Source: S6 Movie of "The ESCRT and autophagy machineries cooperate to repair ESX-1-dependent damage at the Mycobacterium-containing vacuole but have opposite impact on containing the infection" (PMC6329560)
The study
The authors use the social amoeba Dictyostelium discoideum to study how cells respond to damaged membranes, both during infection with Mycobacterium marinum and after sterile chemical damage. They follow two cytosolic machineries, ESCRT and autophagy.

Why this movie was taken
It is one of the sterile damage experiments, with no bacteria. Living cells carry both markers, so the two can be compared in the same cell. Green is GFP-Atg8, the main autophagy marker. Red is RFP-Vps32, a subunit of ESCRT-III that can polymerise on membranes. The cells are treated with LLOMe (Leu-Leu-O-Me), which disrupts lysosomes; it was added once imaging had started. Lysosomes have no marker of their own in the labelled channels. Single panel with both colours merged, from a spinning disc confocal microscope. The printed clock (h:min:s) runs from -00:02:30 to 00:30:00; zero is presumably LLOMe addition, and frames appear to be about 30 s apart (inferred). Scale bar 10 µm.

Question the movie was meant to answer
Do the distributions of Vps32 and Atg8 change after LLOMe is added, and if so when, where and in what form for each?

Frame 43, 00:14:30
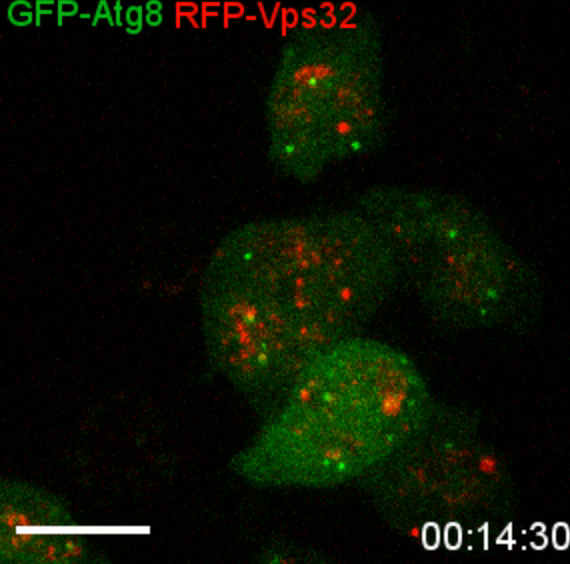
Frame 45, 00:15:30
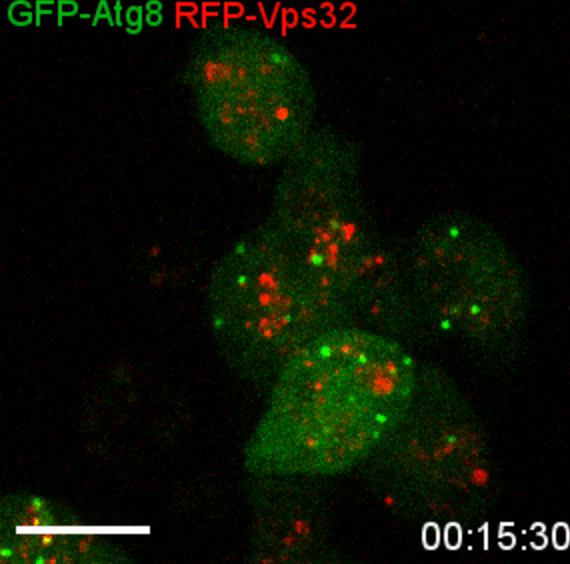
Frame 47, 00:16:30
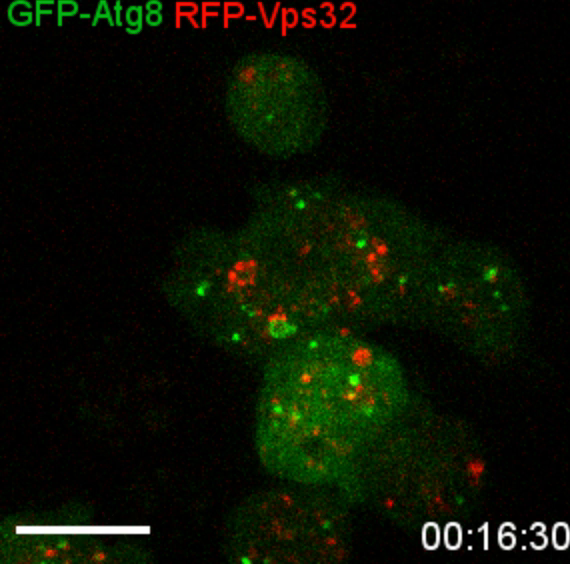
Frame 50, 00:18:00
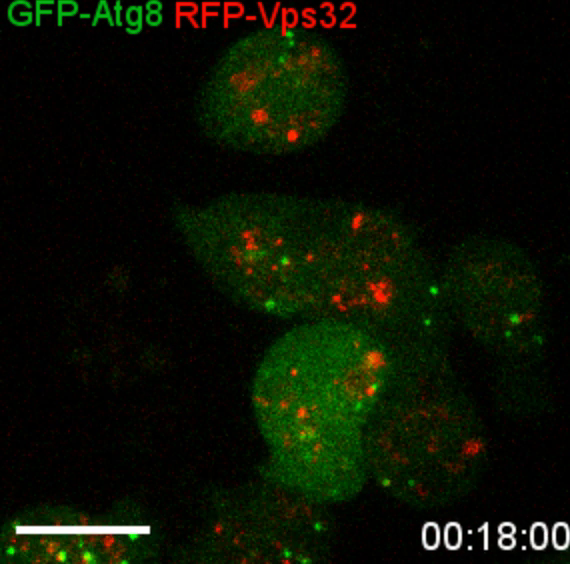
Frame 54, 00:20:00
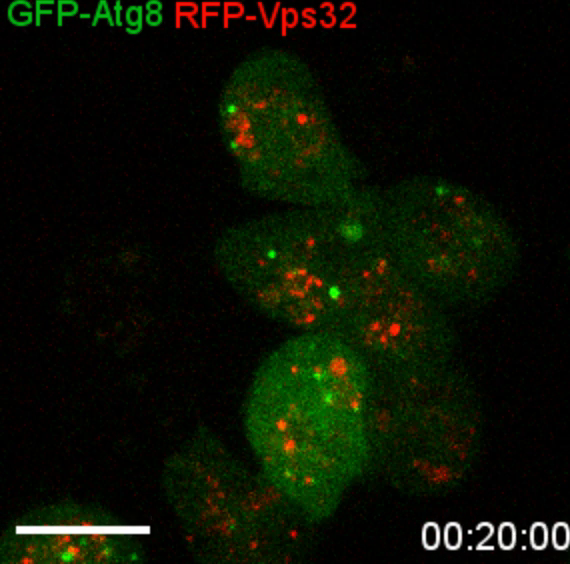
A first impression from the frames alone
Atg8 ring about 1.5 µm across carries an ESCRT-III cap on one side instead of a mixed coat. Seen: a GFP-Atg8 ring with a darker centre has Vps32 confined mainly to its cell-interior side at 00:16:30. A dimmer ring keeps Vps32 at one edge through 00:17:30. Established: ESCRT can help repair lysosomes, and Atg8 proteins can mark autophagosomes or be attached directly to damaged single membranes. Inference: one compartment may be divided into an ESCRT domain and an Atg8 domain. Vps32 could mark the lesion or the still-open rim of an enclosing membrane, where ESCRT would close the phagophore. Those two readings give Vps32 very different jobs.

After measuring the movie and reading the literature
Repair protein patch beside one Atg8 ring
In one amoeba with chemically damaged lysosomes, one ring of the autophagy protein Atg8 has a patch of the membrane-repair protein Vps32 beside it for about a minute, but most other Atg8 bodies measured do not beat chance for this and the paper already prints this very ring.

The tests that would decide what this ring is cannot be run: the movie has no lysosome marker, no membrane count and no closure readout. Two tests that could be run gave weak support. Vps32 beats chance at only 2 of 13 Atg8 ring or disc object-frames, and is one-sided beyond chance in 4 of 13.

When LLOMe breaks lysosomes, Dictyostelium sends ESCRT-III and, minutes later, Atg8 to the damage. The first reader saw an Atg8 ring wearing a Vps32 cap and proposed two domains on one compartment.

Seen: one ring, in one cell, for three frames. At 16:30 the ring is about 1.1 µm across, the strongest found in the movie, with Vps32 along about 100° of its edge (142 v 22 grey levels). The bias lasts to 17:30 (160 v 30, 74 v 6). Colours are registered and barely clipped. But Vps32 is crowded: 2-5% of nearby random circles look as one-sided in a given frame, and the ring was picked by eye. Red peaks 0.15-0.3 µm outside green. Atg8 thins beneath the patch in one of three frames. So I accept a patch beside the ring, not a shared membrane, and I could not confirm that it faces the cell interior.

Other Atg8 bodies in this area have Vps32 at a side, inside, across or nearly absent. No fixed pole appears.

Untested: the cause. My preferred account (about 50%) is discrete Vps32 foci on a damaged endolysosome that later gains an Atg8 coat. Vps32 was near before the ring, but Atg8 was also there in frames 43-44, so the order on this object is not clean. Foci versus rings in the dextran movie fit, though Vps4 there resembles Atg8 and dye bleeds through. A neighbouring Vps32-bearing vesicle is nearly as likely (38%). ESCRT closing a phagophore is known elsewhere (PMC6054611; PMC6548130), but Vps32 breadth and the intact Atg8 in later frames speak against it (7%).

The source paper prints this ring in S3A, patch included, to show that Vps32 precedes Atg8; it mentions spatial appearance and partial temporal segregation, never a cap. It reports adjacent Vps32 and Atg8 zones on bacterial vacuoles in Fig 3F-G. What remains new is a description of one sterile example. A lysosomal membrane marker with fast thin sections, in wild type and atg1-null cells, would decide.

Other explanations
1. A separate Vps32-bearing lysosome or cluster touching, or projected beside, the ring (about 38%). Test needed: thin fast z-sections; cannot be run. FOR: outward red offset; crowded Vps32, 9 of 13 Atg8 object-frames no more one-sided than chance and 11 of 13 with no significant Vps32 excess; coarse 1-1.5 µm z-steps in general. AGAINST: contact in three consecutive frames while ring and patch move.
2. ESCRT at the open rim of a phagophore (about 7%). Test needed: membrane count by EM or a closure assay; cannot be run. FOR: Atg8 weakest under the cap in f47; a subset of CHMP2A at phagophore-like edges (PMC6054611); Atg8a crescents in trafE-null after LLOMe (PMC10181826). AGAINST: no Atg8 gap in f48-49; broad cap; Vps32 already nearby.
3. Vps32 marks the lesion on the ring membrane (about 4%). Test needed: lesion reporter; absent. AGAINST: foci occur all over.
4. Colour shift, clipping or compression (about 1%): zero global shift, negligible clipping; motion between sequential colours was not excluded, but the patch angle changes.

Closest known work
Nearest: PMC6329560 (source, opened): same proteins and cells, adjacent Vps32 and Atg8 zones on bacterial vacuoles, and this ring printed in S3A. Left as new: only the written description of a one-sided patch at one sterile-damage ring.
PMC10181826 (passages read): Vps32 and Atg8a each after LLOMe in Dictyostelium, Atg8a crescents in the mutant; the two proteins not shown together in the passages read.
PMC6054611 (passages read): CHMP2A beside LC3, a subset at the edge of phagophore-like structures; starvation.
PMC6548130 (passages read): yeast Snf7/Vps4 localise to and close autophagosomes.
PMC12865045 (passages read): ESCRT evenly spread on LLOMe-damaged HeLa lysosomes, fragmented without ATG8s; contrasts with patchy foci here.
PMC10561555, PMC10481663, PMC12128658, PMC13144738, PMC13442042 (search openings only, not opened): ATG8 conjugation or ATG8-linked ESCRT recruitment at damaged lysosomes.

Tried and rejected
General capped-ring rule: fails (asymmetry above chance in 4 of 13 object-frames). Vps32-before-Atg8 on this ring: not clean, Atg8 is also present nearby in f43-44. 'Faces cell interior': discarded, mask areas 246-1163 µm² because touching cells merged or split; the same mask weakens the depth-matched null. Whole-field null (4.5-18%) replaced by local nulls. Channel shift, saturation, repeated frames: no support. S5 perimeter ratio kept only as weak support: Vps4 resembles Atg8, and dextran bleeds through. No published capped ring after sterile lysosome damage found, in an index that misses paywalled work.

